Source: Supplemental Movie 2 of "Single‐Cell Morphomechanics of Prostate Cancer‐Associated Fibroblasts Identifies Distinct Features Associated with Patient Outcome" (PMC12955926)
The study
The authors grow patient-matched cancer-associated fibroblasts (CAFs) and non-malignant prostate fibroblasts (NPFs) from surgery specimens and compare their shape and mechanics by microscopy, atomic force microscopy and real-time deformability cytometry (RT-DC).

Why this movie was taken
It shows an RT-DC run. It is a recording of the acquisition screen; the sample label appears to read 186_CAF_ctrl, so probably untreated or vehicle-control CAFs. Detached, unlabelled cells in viscous methylcellulose buffer flow through a 30 µm channel constriction at 0.32 µl/s (sheath 0.24, sample 0.08) and are imaged at about 4000 frames/s; the display shows only some of these. Top: raw brightfield image, binary image with the detected outline in red, and a status box with a running clock (about 5 to 47 s). Below: deformation against area (µm²), lateral position against position along the channel (µm), and temperature (no reading). Each dot is one detected event; grey dots are probably outside the gate. Side panels are instrument controls.

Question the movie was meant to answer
What size and deformation do individual suspended cells show under shear in the channel, and how do these vary across the sample?

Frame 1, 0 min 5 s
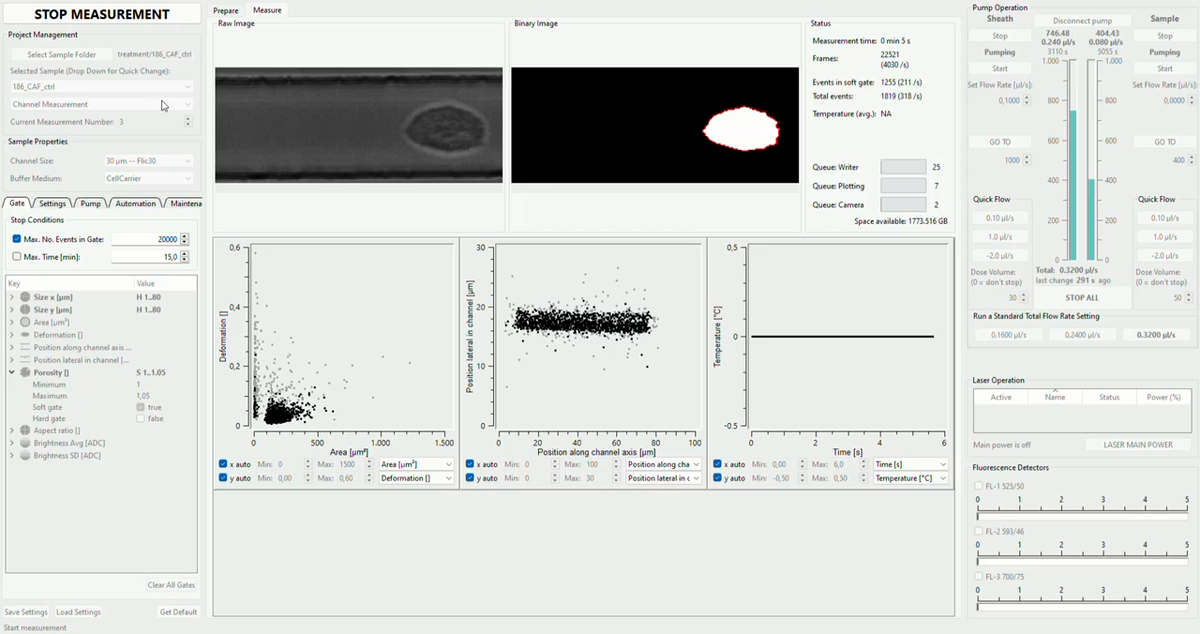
Patient-derived prostate fibroblasts, probably untreated CAFs, are being deformed one by one by fluid shear. In tissue, fibroblasts spread and pull on matrix through adhesions and actomyosin stress fibres. Detached, they lose that architecture and generally round up, so the cortical actin shell, cytoplasm and nucleus resist deformation. Viscous buffer loads each cell without wall contact, and RT-DC reads the resulting departure from a circular outline. At this flow rate, transit through the imaged stretch takes well under a millisecond, so the response should be almost entirely passive.

The run is already at steady flow. The cell in view is stretched along the channel, roughly 23 by 14 µm, with clear fluid on both sides, so hydrodynamic stress rather than squeezing is probably shaping it. Its granular interior would fit organelles and nucleus, which brightfield cannot separate. Most events cluster at about 100–300 µm² and deformation below 0.1, and travel in a narrow central band, so they experience similar shear. Of 1819 events, 1255 pass the soft gate, which limits outline porosity; the near-zero-area events with widely scattered deformation are probably debris or fragments. Deformation also depends on size and resting shape, so low values alone do not establish stiffness.

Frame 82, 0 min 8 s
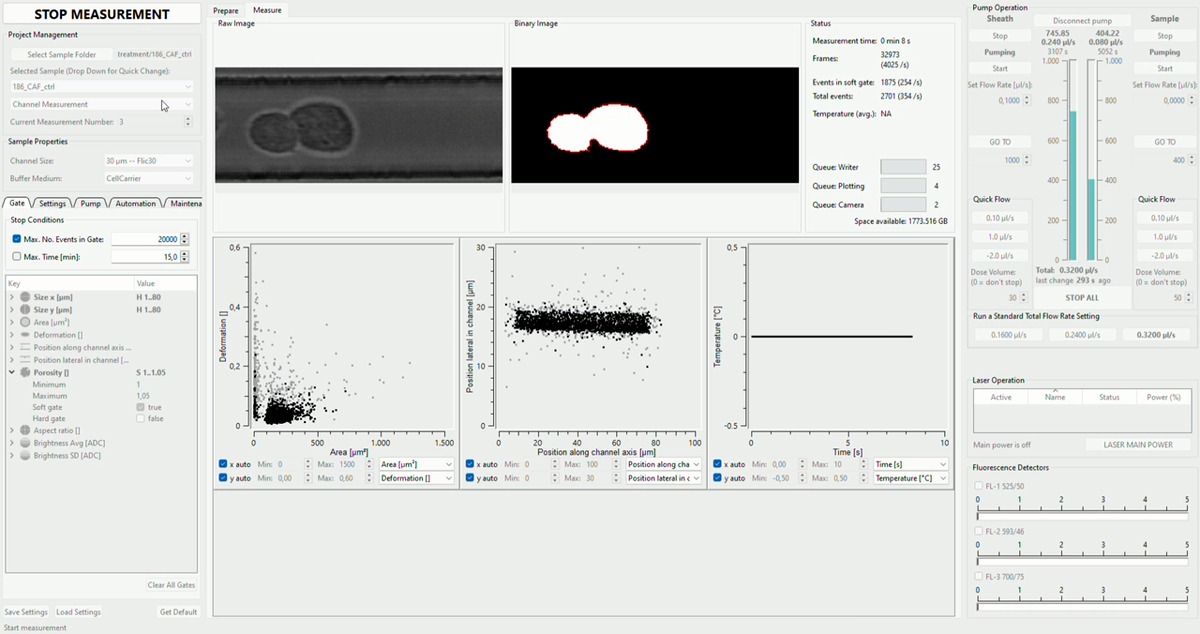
The suspension is supplying a mixture of single cells, small particles and joined objects, and the current event is probably a cell doublet. Two granular, rounded bodies of unequal size, roughly 12 and 17 µm across, meet at a sharp notch; incomplete dissociation or re-adhesion would explain this. A large bleb or late division is possible, but the granular contents of both lobes make a bleb less likely. Its non-circularity comes largely from the two-body outline, so it says little about stiffness, and the notch probably raises its porosity, the property the soft gate limits.

Earlier in the interval, a rounded body passed with a beaded extension, perhaps a leftover cell process or attached fragments, while other single cells were smooth and oval or nearly round. About 880 new events arrived, 620 of them in the gate (70%, against 69% before), and the main cluster stayed put: the sampled population looks stable. At this flow each cell is caught about once, so these shape differences are between cells.

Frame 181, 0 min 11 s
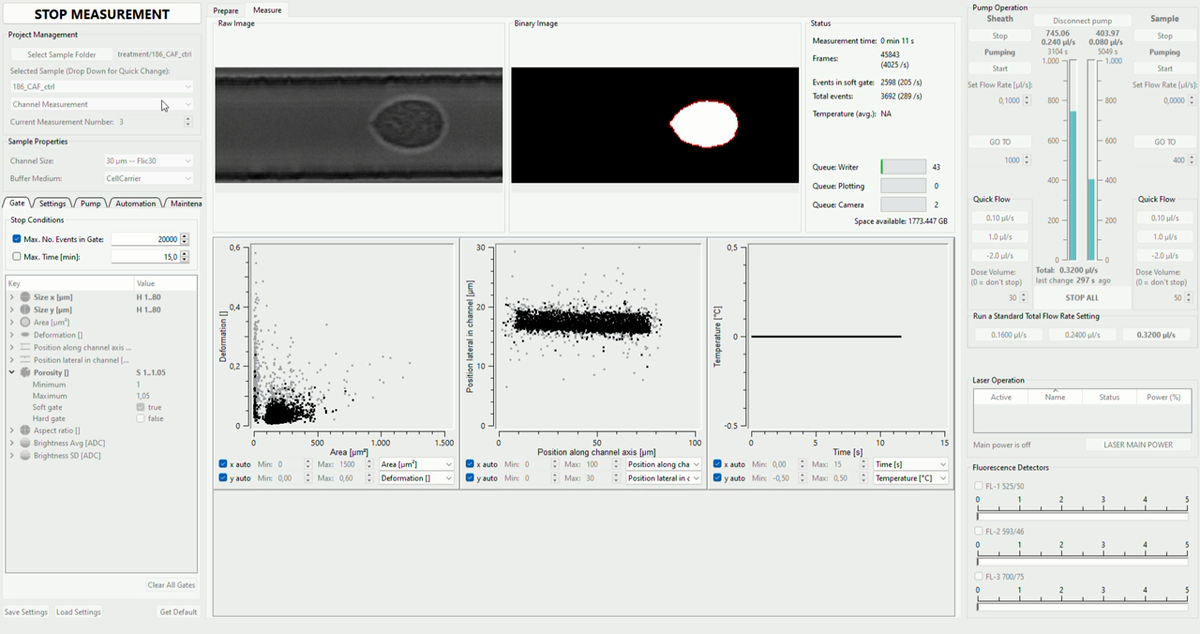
The CAF suspension keeps delivering single cells that differ in outline, and the current one is a teardrop. It measures roughly 20 by 14 µm, has a granular interior and tapers at one end along the flow axis. Shear in channel flow can shape a soft cell unevenly from front to back, but a partly retracted cell process or uneven cortex could also leave a taper. A single view, with flow direction unclear, cannot separate these. Its modest elongation and area near 220 µm² put it in the main cluster.

Shortly before it, three cells passed in a touching chain, and detection outlined only the end cell, a wedge shaped by its neighbour. Incomplete dissociation or re-adhesion would explain the chain; contact shape of this kind can enter the data as if it were single-cell deformation.

Two other cells stayed nearly round. A tiny particle and a thin, ragged strand also passed, which supports the earlier reading that many small-area events are debris; a strand scores high deformation simply by being non-circular.

Of about 990 new events, 723 entered the gate (73%), and the main cluster stayed put, so sampling remains stable.

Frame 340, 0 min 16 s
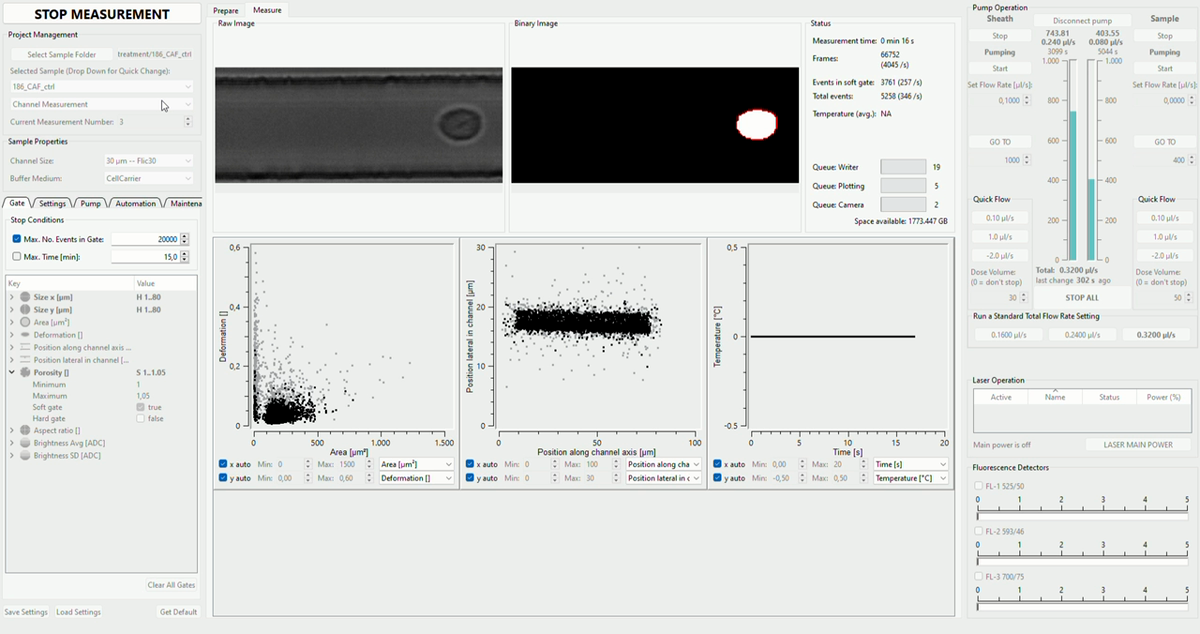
The CAF suspension continues to show broad variation in size and outline. The current cell is small and smoothly oval, roughly 12 by 9 µm, with an area near 90 µm². It lies just below the main cluster, between single cells and presumed debris. A small fibroblast, a shrunken dying cell or another stromal cell could look like this. Because it fills less of the channel, it should feel weaker shear stress, so its mild elongation need not mean it is stiff.

Joined cells passed at about 13 and 14 s: a very large cell touching a smaller one at each end, then a large cell with a smaller one pressed against its flattened back. These suggest incomplete dissociation or re-adhesion, and the contact faces, not flow alone, shape such outlines.

Most single cells, including one drawn into a fine thread, tapered toward the same end of the channel as the earlier teardrop. That repetition favours flow-related shaping over randomly oriented cortical irregularities; the thread is probably a leftover cell process or attached fragment.

About 1570 new events arrived, 1163 in the gate (74%). The main cluster and central band held their positions, so sampling conditions still look stable.

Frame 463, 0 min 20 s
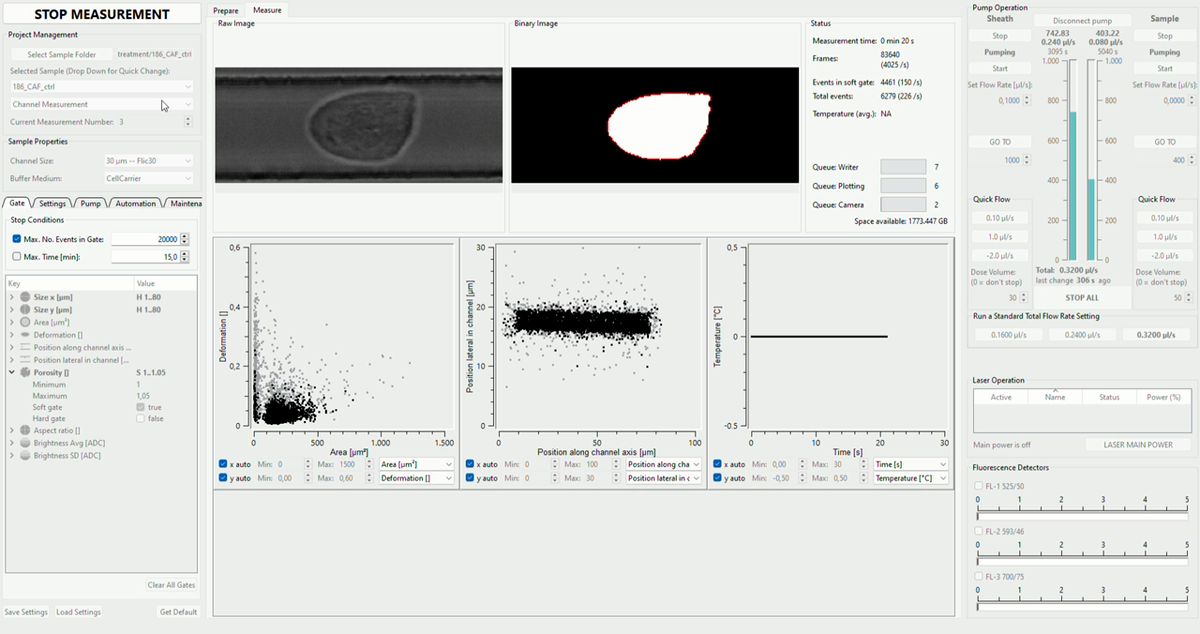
The channel is now shearing an unusually large CAF, about 31 by 20 µm with an area near 490 µm², roughly three times that of a typical single cell here. Filling about two-thirds of the channel width, it feels stronger shear than smaller cells, so its elongation alone does not make it softer. One end is rounded and the other blunt and lopsided. A bullet shape is common in channel flow, but the offset corner suggests uneven cortex or a leftover process. No notch marks it as a doublet; a large fibroblast, possibly polyploid or senescent, is a guess.

It is not alone. At about 17 s another cell of nearly the same area passed, about 30 by 21 µm but with a smooth, evenly rounded outline, so cells this large also differ in shape. Just before that, two cells passed pressed together, with only one outlined.

A jagged body also passed, probably a damaged cell or debris. A smooth cell carried a thread about 8 µm long, probably a leftover process or attached strand, pointing the same way as the tapers noted before.

Events slowed to about 240/s despite unchanged flow (1021 new, 69% gated), probably from patchy cell supply; the main cluster held.

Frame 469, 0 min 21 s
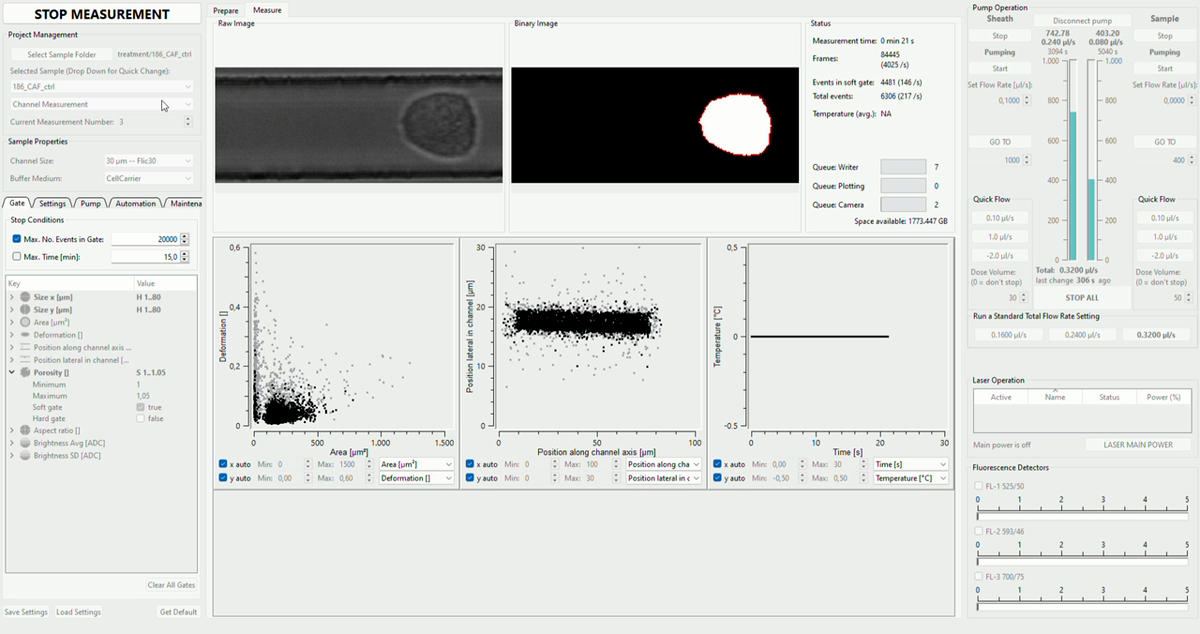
The current CAF is a fairly large single cell whose two ends differ: a narrower, rounded nose and a flattened opposite end, facing the same way as in the very large cell before it. This bullet-like asymmetry fits channel flow loading front and back differently. If so, the nose probably leads, though an uneven cortex or resting shape remains possible.

At roughly 21 by 18 µm, and about 310 µm² in area, the cell fills nearly as much channel width as the previous one but is much less elongated. Local shear may therefore be similar, so a stiffer cell or simply a shorter resting shape could explain the difference. A smaller, smooth oval cell, about 18 by 12 µm, passed between them.

Only about 0.2 s elapsed, adding 27 events (20 gated), too few to test a change in the population; the main cluster and central band are unchanged.

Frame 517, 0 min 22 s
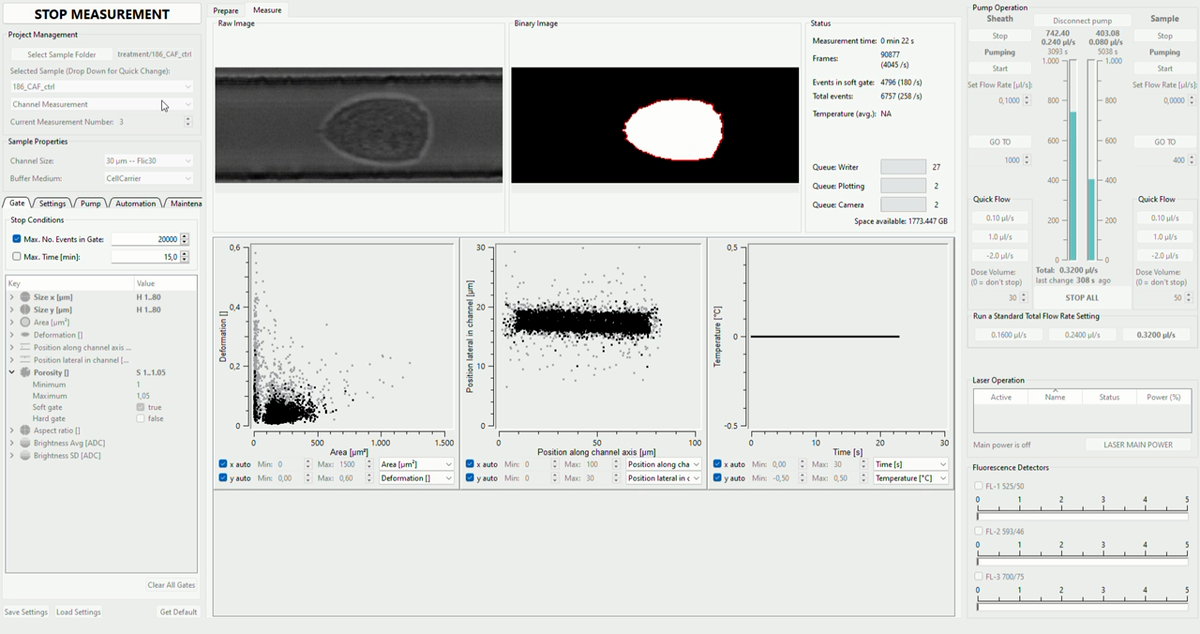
The flow is now stretching another large, bullet-shaped CAF, about 29 by 18 µm with an area near 410 µm². It spans almost the same channel width as the previous cell but is about 40% longer, so under comparable confinement the two reach very different outlines. A softer cortex or interior could explain this, as could a longer resting shape or larger volume. A single image cannot separate these, and the small spikes on its outline may come from thresholding its faint edge.

The narrower nose faces the same way as before. Three smaller single cells also tapered in that direction, while a fourth small body, roughly 17 by 10 µm, carried a pinched, ragged projection there. Such a shared orientation across sizes strengthens the case for flow-related shaping, although the projection is probably a leftover process or attached fragment. A tiny particle, probably debris, also passed.

About 450 events arrived in roughly 1.6 s, 315 of them gated (70%), and the main cluster held, so sampling remains stable.

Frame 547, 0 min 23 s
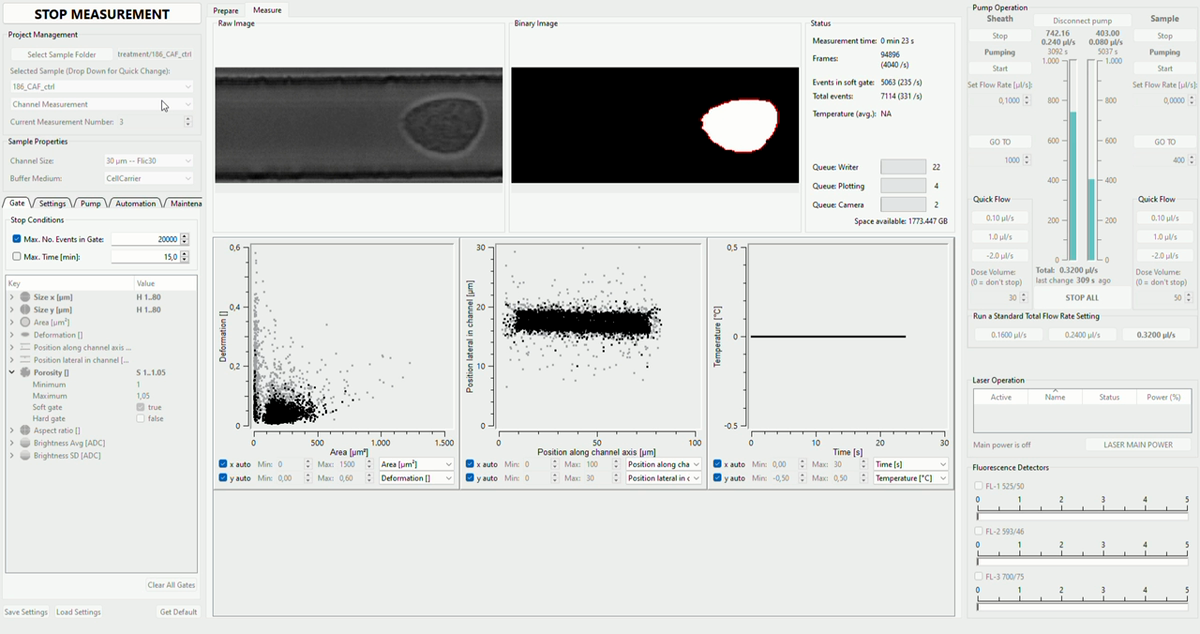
The CAF suspension is now delivering events faster, and the current cell is another single, teardrop-shaped one. It measures roughly 23 by 16 µm, with a granular interior and its narrower nose facing the same way as in earlier cells. It is smaller and less elongated than the cell before it, but it also spans less of the channel and so feels weaker shear; the contrast need not reflect stiffness.

Several smaller cells, about 13–18 µm long, ranged from nearly round to tapered. Three cells shared the imaged stretch at one moment, two of them almost touching and the third about 30 µm away, with only the third outlined. Fine threads projected from two of them into the gap, probably leftover processes. Such close neighbours might disturb each other's flow. Two thin, dark slivers also arrived together; the outlined one, about 11 by 4 µm, lay along the flow, probably a detached process or debris.

The roughly 360 events in 1 s (75% gated) exceed the recent 240–280/s, which supports patchy cell supply. The main cluster and central band are unchanged.

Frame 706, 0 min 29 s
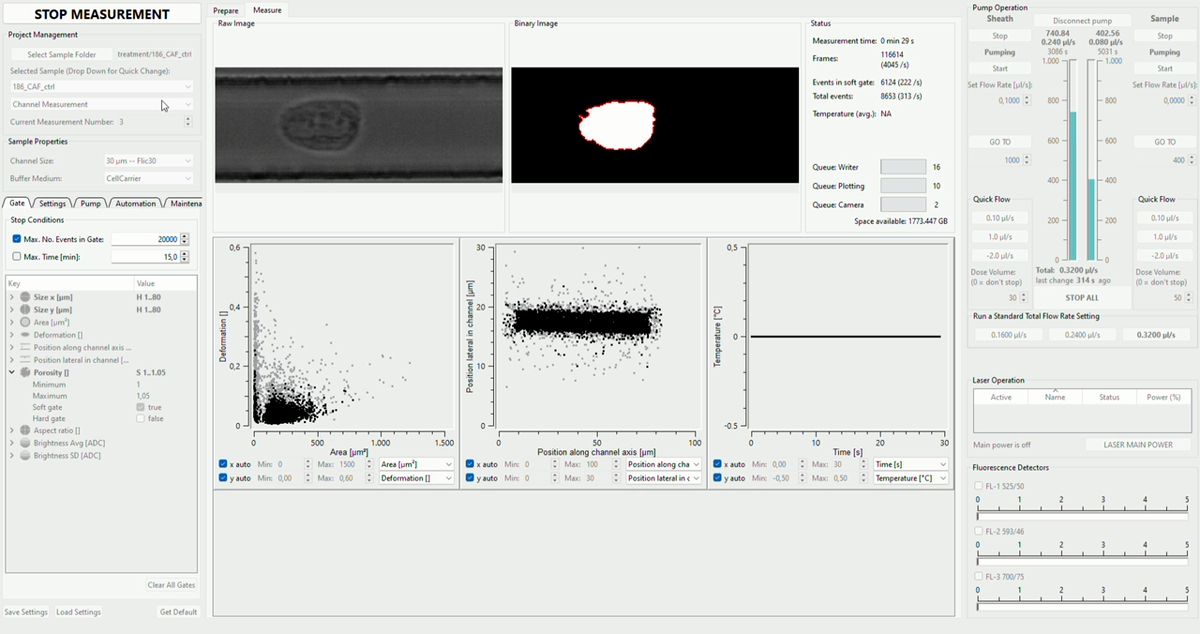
The CAF suspension now brings clusters as well as single cells. At about 24 s a multicellular aggregate filled most of the channel's width and more than 50 µm of its length, its cells pressed together along flattened borders; incomplete dissociation or re-adhesion would explain it. Detection outlined only a crescent of its end cell. Several touching pairs followed, some with just one member outlined, so contact-shaped cells can enter the single-cell data. Shortly before the aggregate came a very large cell, about 33 by 22 µm (560 µm²).

The current cell, roughly 23 by 15 µm, has a coarser interior than most, with dark, uneven patches. Large vesicles or clumped organelles could give this texture; unlabelled brightfield cannot show viability. Its edge looks smooth in brightfield, so the small notch in its detected outline is probably a thresholding loss. RT-DC takes deformation from the convex hull, which bridges notches (PMC5999349), so this one should raise porosity more than deformation.

A dark, almost circular body only about 8 µm across also passed; it may be a small non-fibroblast cell or an apoptotic body, and weak shear at that size would leave it round even if soft.

About 1540 events arrived (69% gated) at roughly 285/s, and the main cluster held.

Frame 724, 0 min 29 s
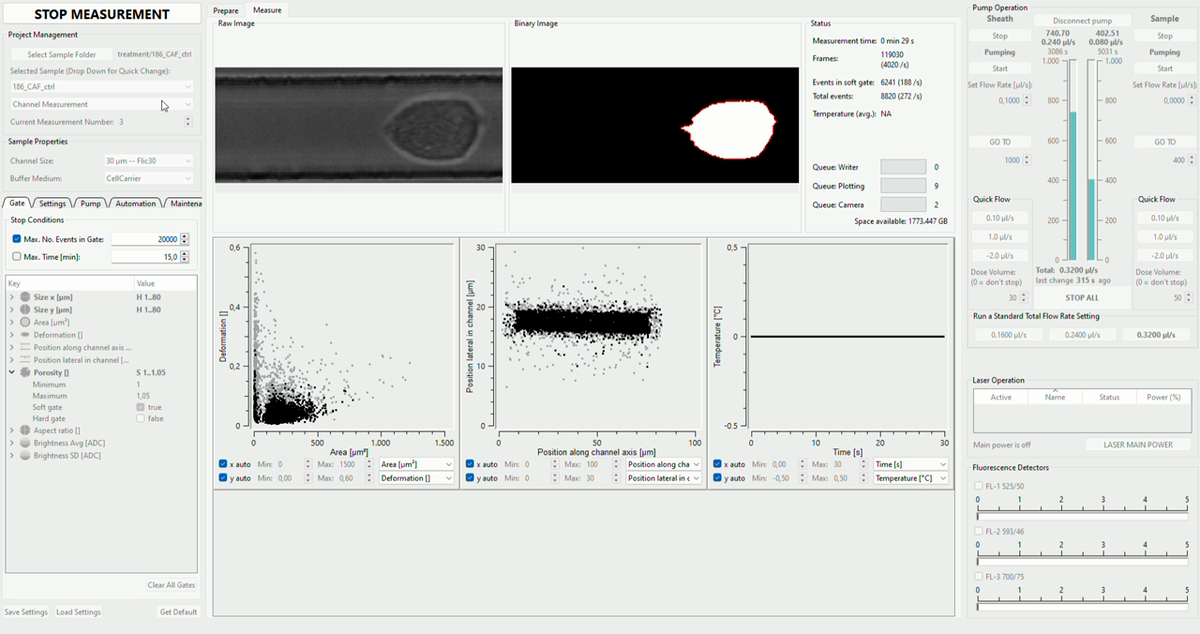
The flow is now shaping another large CAF, about 28 by 18 µm with an area near 380 µm², into a tapered body with a short pointed tip. The nose faces the same way as earlier tapers, and the opposite end is broad and slightly angular. Flow probably accounts for the overall taper; the fine tip is more likely a leftover process, a small bleb or faint-edge thresholding, and would add to non-circularity without reporting compliance.

Five smaller, smoother cells passed first. Two oval ones make a useful pair: both were about 15 µm long, but one was about 9 µm wide and the other about 11 µm. The narrower cell was more elongated although it should feel slightly weaker shear, so confinement alone does not explain the difference; a softer cortex or an already elongated resting shape could.

About 167 events arrived in 0.6 s (70% gated), and the main cluster and central band held.

